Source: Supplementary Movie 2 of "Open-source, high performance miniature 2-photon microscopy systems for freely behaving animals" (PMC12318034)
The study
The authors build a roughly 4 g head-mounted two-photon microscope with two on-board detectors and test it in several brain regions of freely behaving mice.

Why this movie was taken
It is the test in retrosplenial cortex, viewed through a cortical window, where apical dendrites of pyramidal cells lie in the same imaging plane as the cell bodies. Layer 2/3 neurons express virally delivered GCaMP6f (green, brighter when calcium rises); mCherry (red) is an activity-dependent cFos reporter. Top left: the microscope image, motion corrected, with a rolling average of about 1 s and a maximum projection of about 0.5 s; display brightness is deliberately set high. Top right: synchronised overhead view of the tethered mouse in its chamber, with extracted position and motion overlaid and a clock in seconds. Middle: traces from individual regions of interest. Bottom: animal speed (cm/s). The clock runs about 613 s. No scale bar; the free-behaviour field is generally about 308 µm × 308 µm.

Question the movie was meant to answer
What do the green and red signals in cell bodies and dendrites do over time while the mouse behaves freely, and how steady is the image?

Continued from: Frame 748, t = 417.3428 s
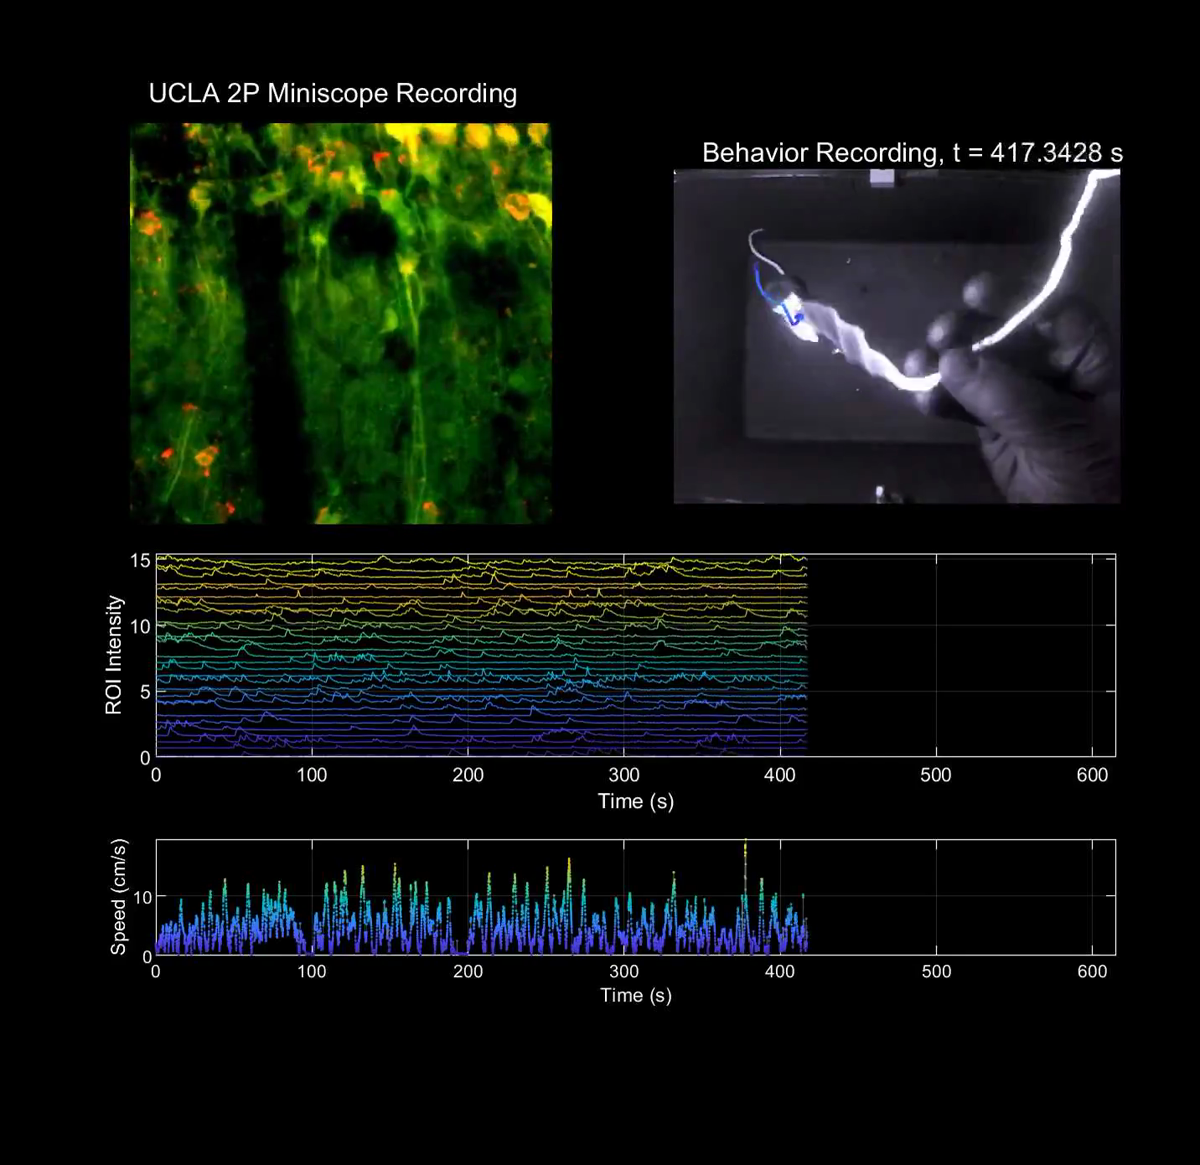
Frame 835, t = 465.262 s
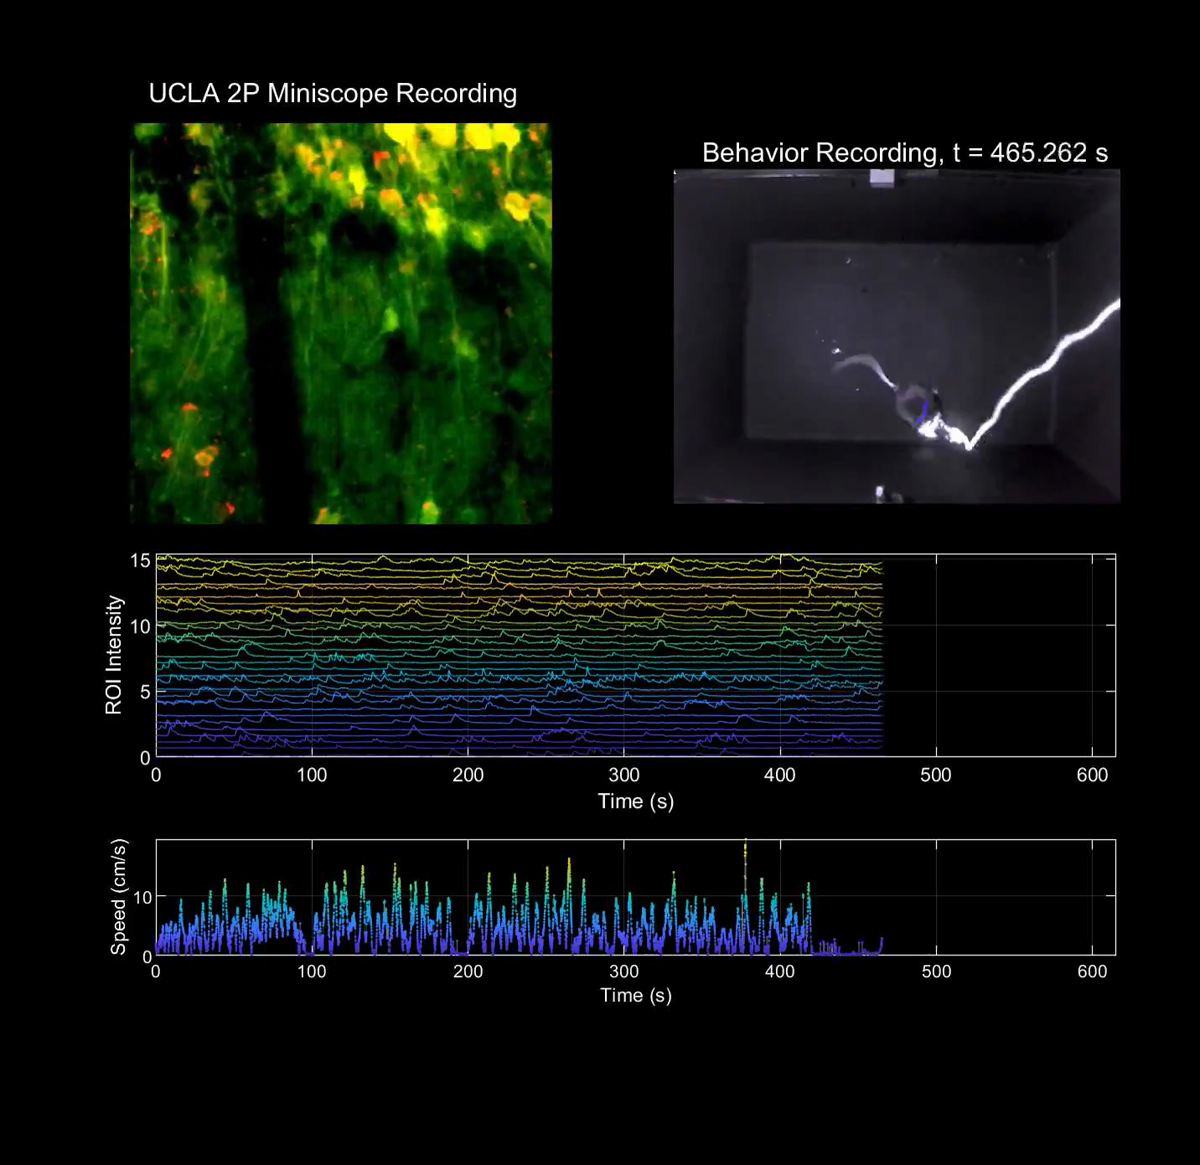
Retrosplenial cells keep trading activity, and a number become active together, while the mouse is almost still. First, a darkened patch crosses the crowded layer: between about 417 and 422 s it moves from the star-shaped cell toward the vessel side, dimming GCaMP6f and mCherry alike, and the mCherry cells recover by 424 s. It begins with a short dash, so movement of tissue is plausible. When the star-shaped cell reappears its GCaMP6f is already low, and it is mainly mCherry by about 428 s, so its episode did end, at an unknown moment.

From about 420 s the mouse rests near one long wall, making only small movements until it begins to stir at 465 s. The cell with the long dendrite has faded by 426 s, and an mCherry cell beyond the vessel flares at 421-428 s and is mainly mCherry by 433 s.

The soma layer is quiet for the first 15 s of rest. Around 441-457 s many somata brighten, then several fade again by 460 s while others stay lit. Different dendrites stand out at 448 and 457 s, so cells still take turns within this rise.

Running is therefore not required, and place or heading alone cannot explain changes while both are nearly constant. In head-fixed mice, place-like retrosplenial cells fell silent during stillness (PMC5557927), so these may be other cells or differently driven ones. Internally generated activity or changing arousal may contribute; no brain-state measure is shown here.

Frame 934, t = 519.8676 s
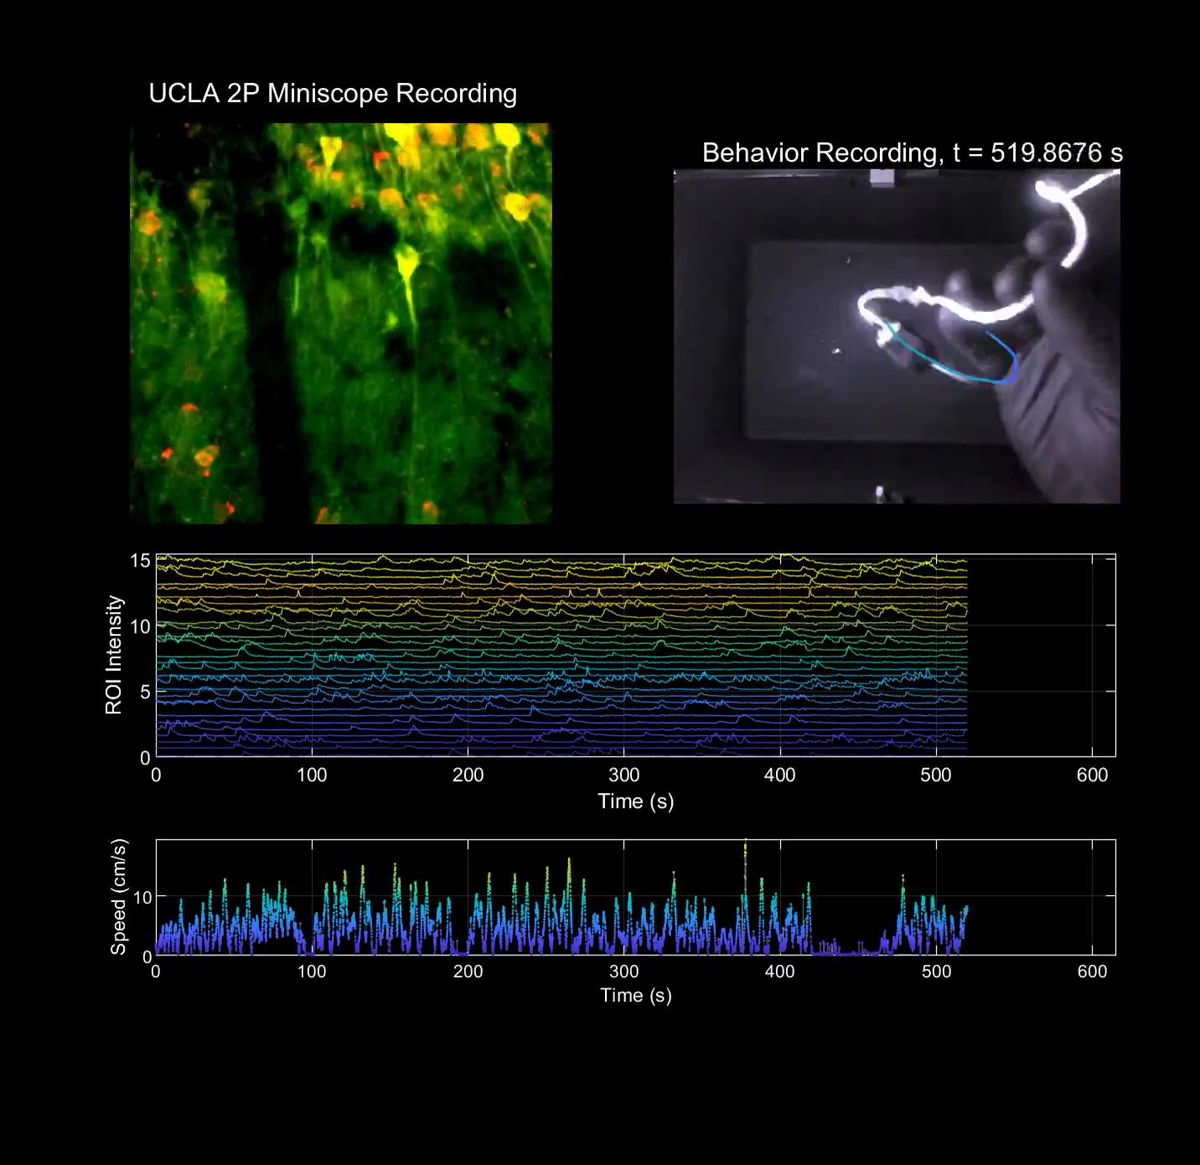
Retrosplenial activity outlasts the mouse's rest for a while, then narrows to a few cells. As the mouse stirs and resumes running, peaking near 13 cm/s at 478 s, about a tenth of the soma layer is strongly GCaMP6f-bright, including a soma just below the layer near the dark gap and another at the far field edge. By about 490 s this has halved, and by 500 s little of the layer is bright. Around 500-502 s the neuropil and the mCherry landmarks also dim and the vessel shadow broadens, so part of that last drop is optical. The earlier fall is mostly neural, because mCherry held steady. No specific link to stillness is supported.

Individual pyramidal cells still take turns. The soma above the round cell lights up at 480-486 s, again briefly at about 504-507 s, and flares at 518-520 s with a thick tapering apical dendrite and a long thin continuation, probably from spikes invading the tree. This continuity supports a pyramidal identity. The round soma, prominent until about 499 s, is weaker by 520 s. Across the vessel, two somata fire in turn from about 504 s; the larger fills its long descending dendrite until about 513 s and is fading by 520 s.

These cells fire in different places and headings, with a hand handling the tether at times, so no single trigger emerges. The mCherry somata remain registered.

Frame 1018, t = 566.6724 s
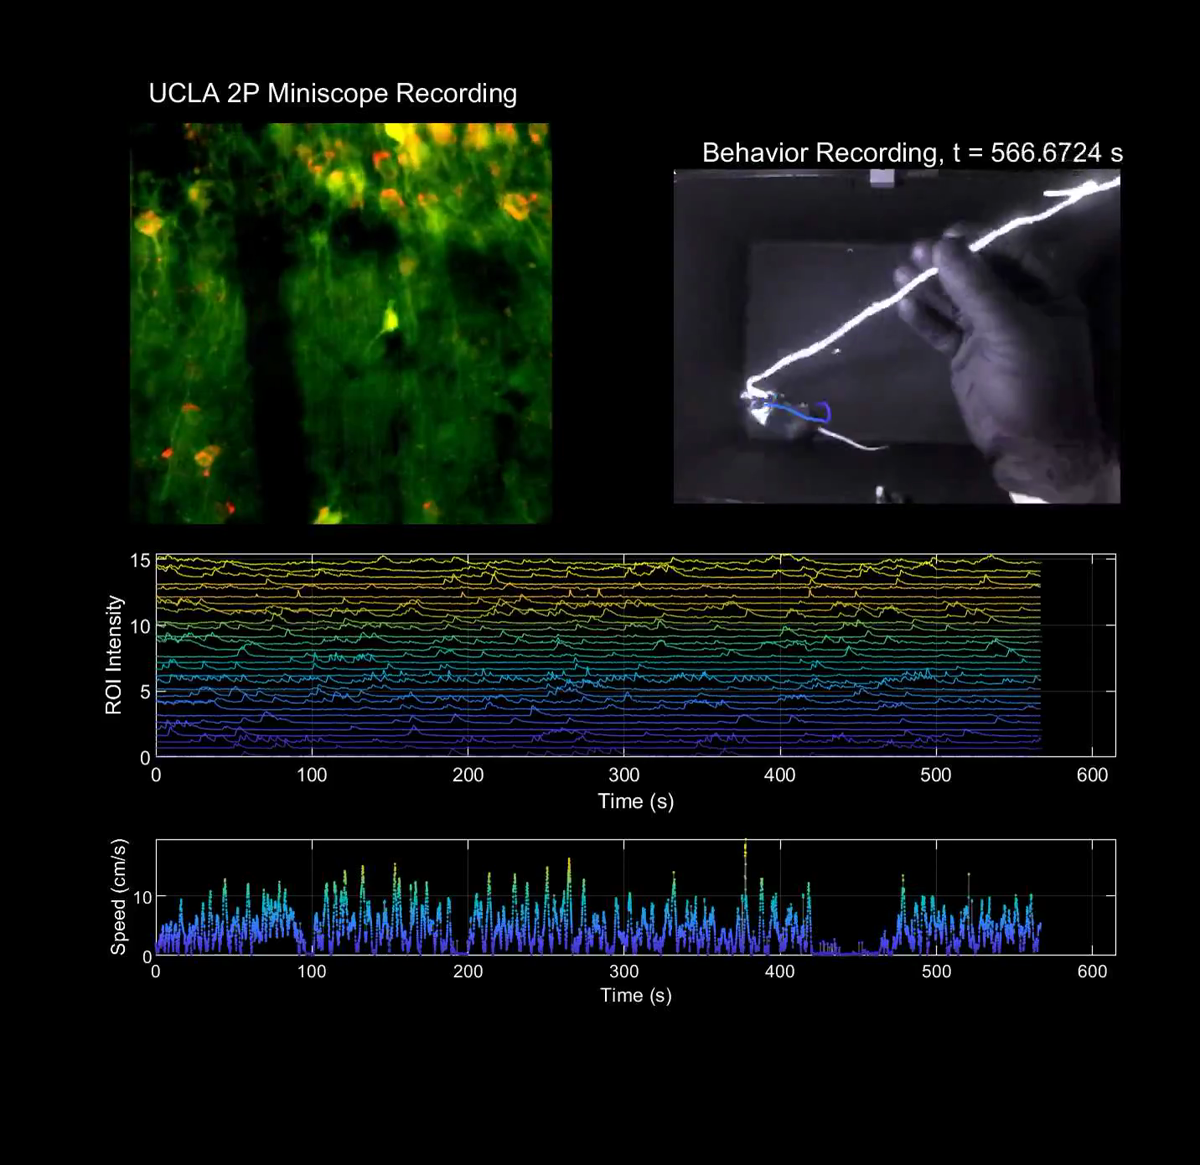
Retrosplenial activity keeps passing from cell to cell as the mouse runs repeated passes and turns at up to about 10 cm/s. The soma above the round cell is still bright at 529 s with its apical dendrite, but has faded by about 536 s. The star-shaped cell, mainly mCherry at 520 s, fires again from about 532 s and fills its branches; at 544 s its soma is still bright but its branches are dimmer, as expected if thin dendrites clear calcium sooner, though saturation could hide some somatic decline. The cell nearer the vessel that joined it near 333 and 403 s is bright with it once more, which makes shared input to these two more plausible.

Other pyramidal somata then light up with descending dendrites, one near the field edge at 548-551 s and another at 560 s, again fitting spikes that invade the apical trees. The round soma is prominent at 544-551 s, weaker at 560 s and bright again at 567 s. Across the vessel, an mCherry cell and its process gain GCaMP6f signal at the end.

By 567 s much of the soma layer shows mainly mCherry. From about 555 s, however, several mCherry landmarks also dim while staying in place, so a small axial shift probably exaggerates the quiet. The sequence crosses several places and headings, so no single trigger emerges.

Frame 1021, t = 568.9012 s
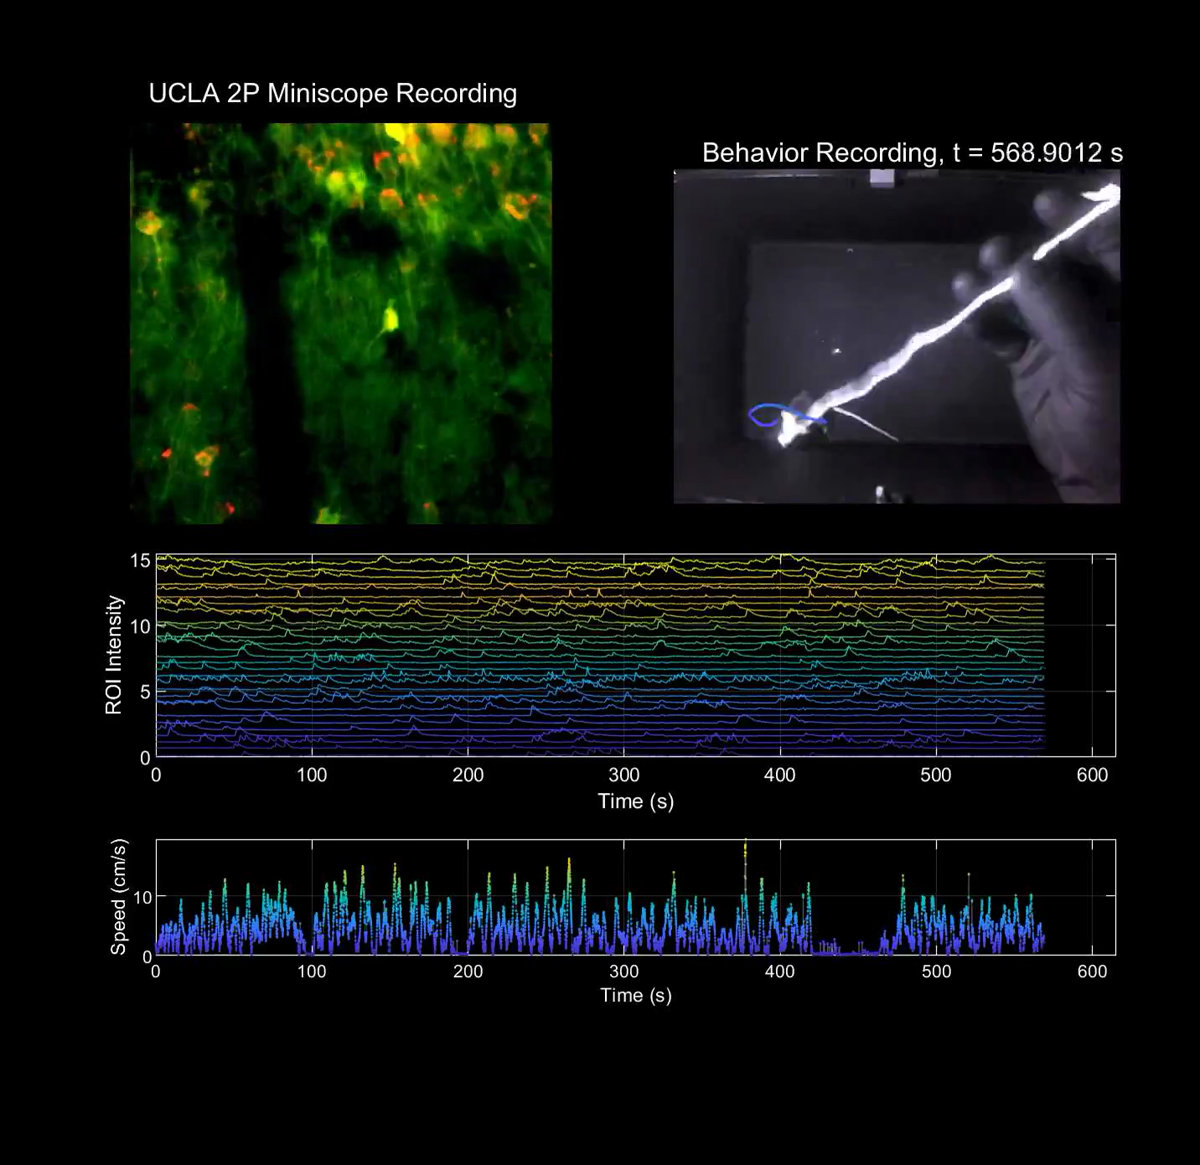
Retrosplenial activity changes little over these two seconds, even though the mouse pokes its head into the corner and begins to loop back. The round soma keeps its strong GCaMP6f signal throughout the head turn. Its activity therefore does not depend on one narrow heading, although saturation could hide smaller changes in firing. Across the vessel, the mCherry cell near the field edge and its process remain lit.

A few vessel-side somata of the crowded layer become modestly brighter with GCaMP6f by 569 s, probably from renewed spiking in a group that has been active together before. The turn could contribute through heading or self-motion input, but one small rise cannot show that, and no long dendrite fills with it.

The larger change is optical. mCherry dims across the field, most at somata along both field edges, and the mCherry channel reaches its lowest level of the recording so far, although the cells hold their positions. The cFos reporter cannot fall in seconds, so the plane has probably shifted or tilted slightly in depth as the mouse turned its head. Cells that dim here should not be read as falling quiet, and the small vessel-side rise is only tentative.

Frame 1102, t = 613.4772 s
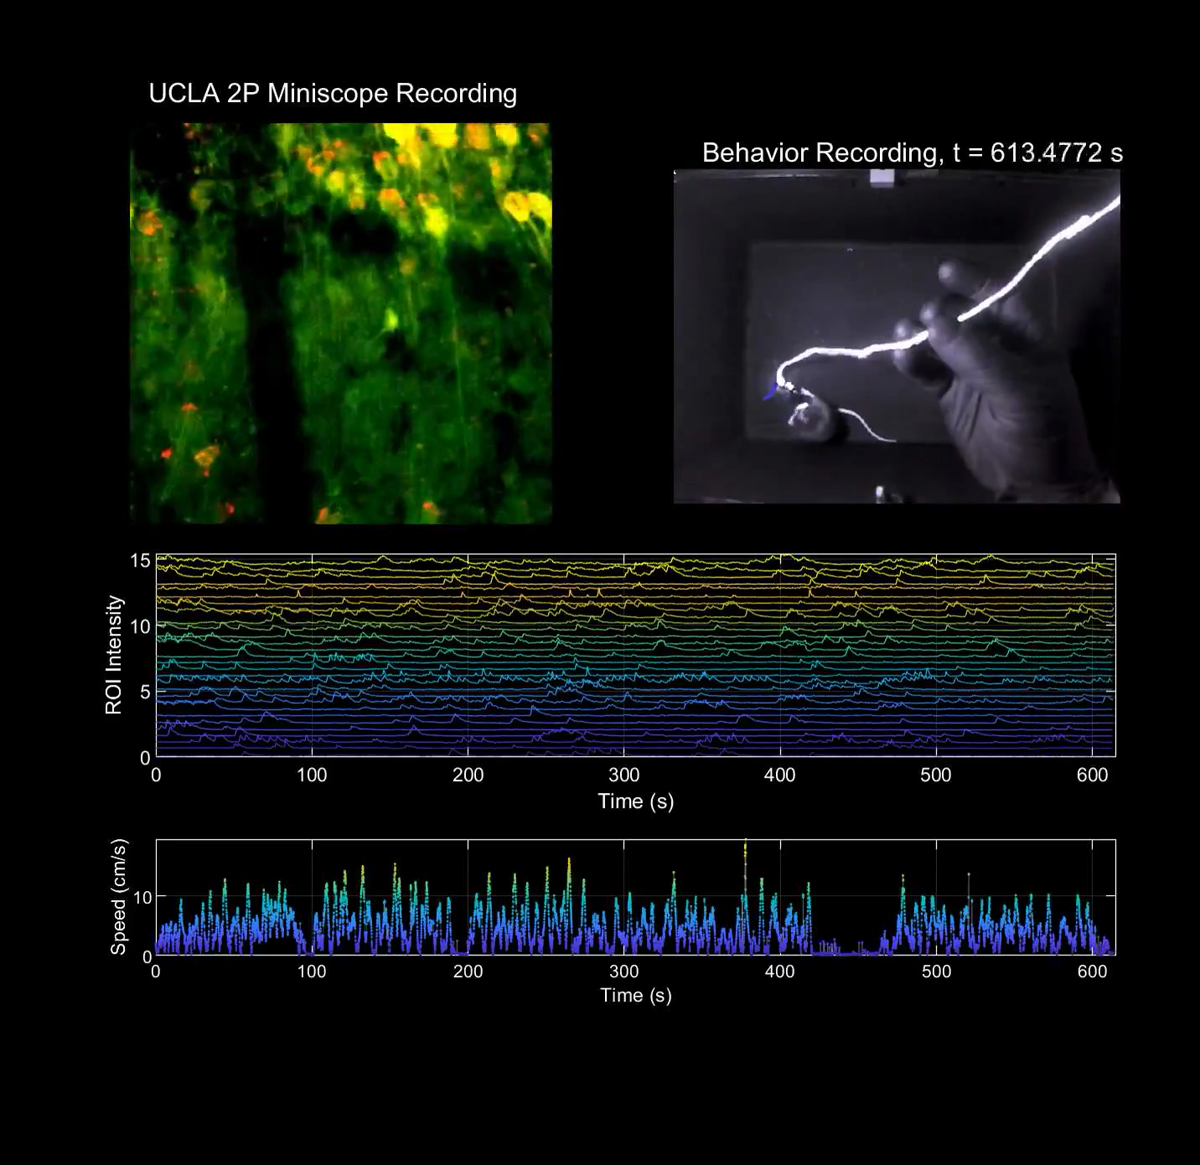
A moderate rise in activity returns to the retrosplenial soma layer, starting while the mouse moves. At 583-586 s, as it goes along the long wall, somata there brighten with GCaMP6f and several long dendrites fill across the neuropil, again fitting spikes that invade the apical trees. By 591 s most of these dendrites have dimmed, but a group of vessel-side somata stays bright through a run of roughly 10 cm/s. The group shrinks as the mouse comes near to a stop from about 600 s and sits curled, perhaps resting or grooming. This rise is therefore not tied to stillness; shared input or arousal could sustain it.

Cells still differ within it. Beyond the vessel, a long process lights up around 599 s and then fades. At 613 s a soma near the field edge is bright with its proximal dendrites, while the round soma has weakened.

The mCherry somata end where they began, so lateral registration held for ten minutes. Depth did not hold as well: between about 570 and 600 s mCherry landmarks across the vessel lose about a quarter of their brightness, then largely recover by 604 s. The soma layer brightens during this dimming, and a slight tilt of the plane might add to it, although the filled dendrites are real calcium signals. No clear new cFos-reporter cell has appeared, as expected of slow expression, though saturation and bleed-through would hide small changes.

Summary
Retrosplenial pyramidal cells combine self-motion, heading and landmark inputs. When they fire, calcium entering the soma and apical dendrite brightens GCaMP6f, while the slow cFos mCherry reporter reflects activity from hours earlier. Activity was broadest in the first 35 s, then cells took turns, often with soma and dendrite lit together, as expected if spikes invade the apical tree. One cell below the soma layer did so near 52, 163, 315, 415 and 520 s and stayed bright from 250 to about 280 s. A star-shaped mCherry-positive cell was active in seven separate episodes (start, 57, 175, 256, 319, 386 and 532 s), with partners that differed between episodes: at 261 s the cell below the layer, at 387-408 s a soma at the layer's lower edge. At 351 s a different pair was bright and the star-shaped cell was not. So cells are reused in changing combinations, not as one fixed ensemble. Where both could be followed, dendrites rose in about 1-2 s and halved in about 3 s, and somata took roughly 5-11 s.

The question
The movie answers it partly. GCaMP6f signals in somata and dendrites rise within seconds and persist for seconds to tens of seconds. No measured cell follows running speed closely, although the display is saturated. mCherry somata hold their places to within a fraction of a micrometre from 0.6 to 613 s, and no clear new one appears.

The corrected image is thus laterally steady enough to follow cells and dendrites for ten minutes, but not fully steady in brightness. Neuropil and mCherry dim together near 172, 255 and 501 s, with a broader vessel shadow, and a similar change accompanies the slowing at 84-95 s. A dark patch crosses the soma layer at 417-423 s, and mCherry dims at about 555-600 s. Such changes fit small axial shifts or vessel changes; axial shifts of several micrometres are known in behaving mice (PMC7318612). Motion correction hides raw lateral movement, and saturation, averaging and bleed-through prevent measurement of spike timing or small cFos changes.

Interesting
First, many somata brightened at 441-457 s during near-stillness, with mCherry steady, so running is not required. The rise was no larger than several seen during movement (135, 302, 324 s). Place-like retrosplenial cells in head-fixed mice were silent when still (PMC5557927), so arousal or internally generated activity may act here. I am fairly sure of the brightening but unsure of its cause. Pupil, EEG or hippocampal recordings, with mCherry as a control for axial drift, would test this.

Second, some mCherry cells, including the star-shaped one, are strongly and repeatedly recruited while neighbouring mCherry cells stay quiet. Past cFos induction may mark cells with different current excitability or inputs. I am moderately confident in the selectivity, but not that cFos predicts activity. Unsaturated, bleed-through-corrected traces from labelled and unlabelled cells across days would test it.

Third, beyond the vessel, a thin process flashes at 307-309 s and 415-420 s only about 4 micrometres from another cell's dendrite, while that cell is dim, and another brightens at 351 s without a clear soma. These could be local dendritic events, but dendrites of other, out-of-plane cells are more likely. Confidence in local events is low. Sparse labelling, structural stacks and fast multiplane imaging of soma and dendrite would separate these possibilities.

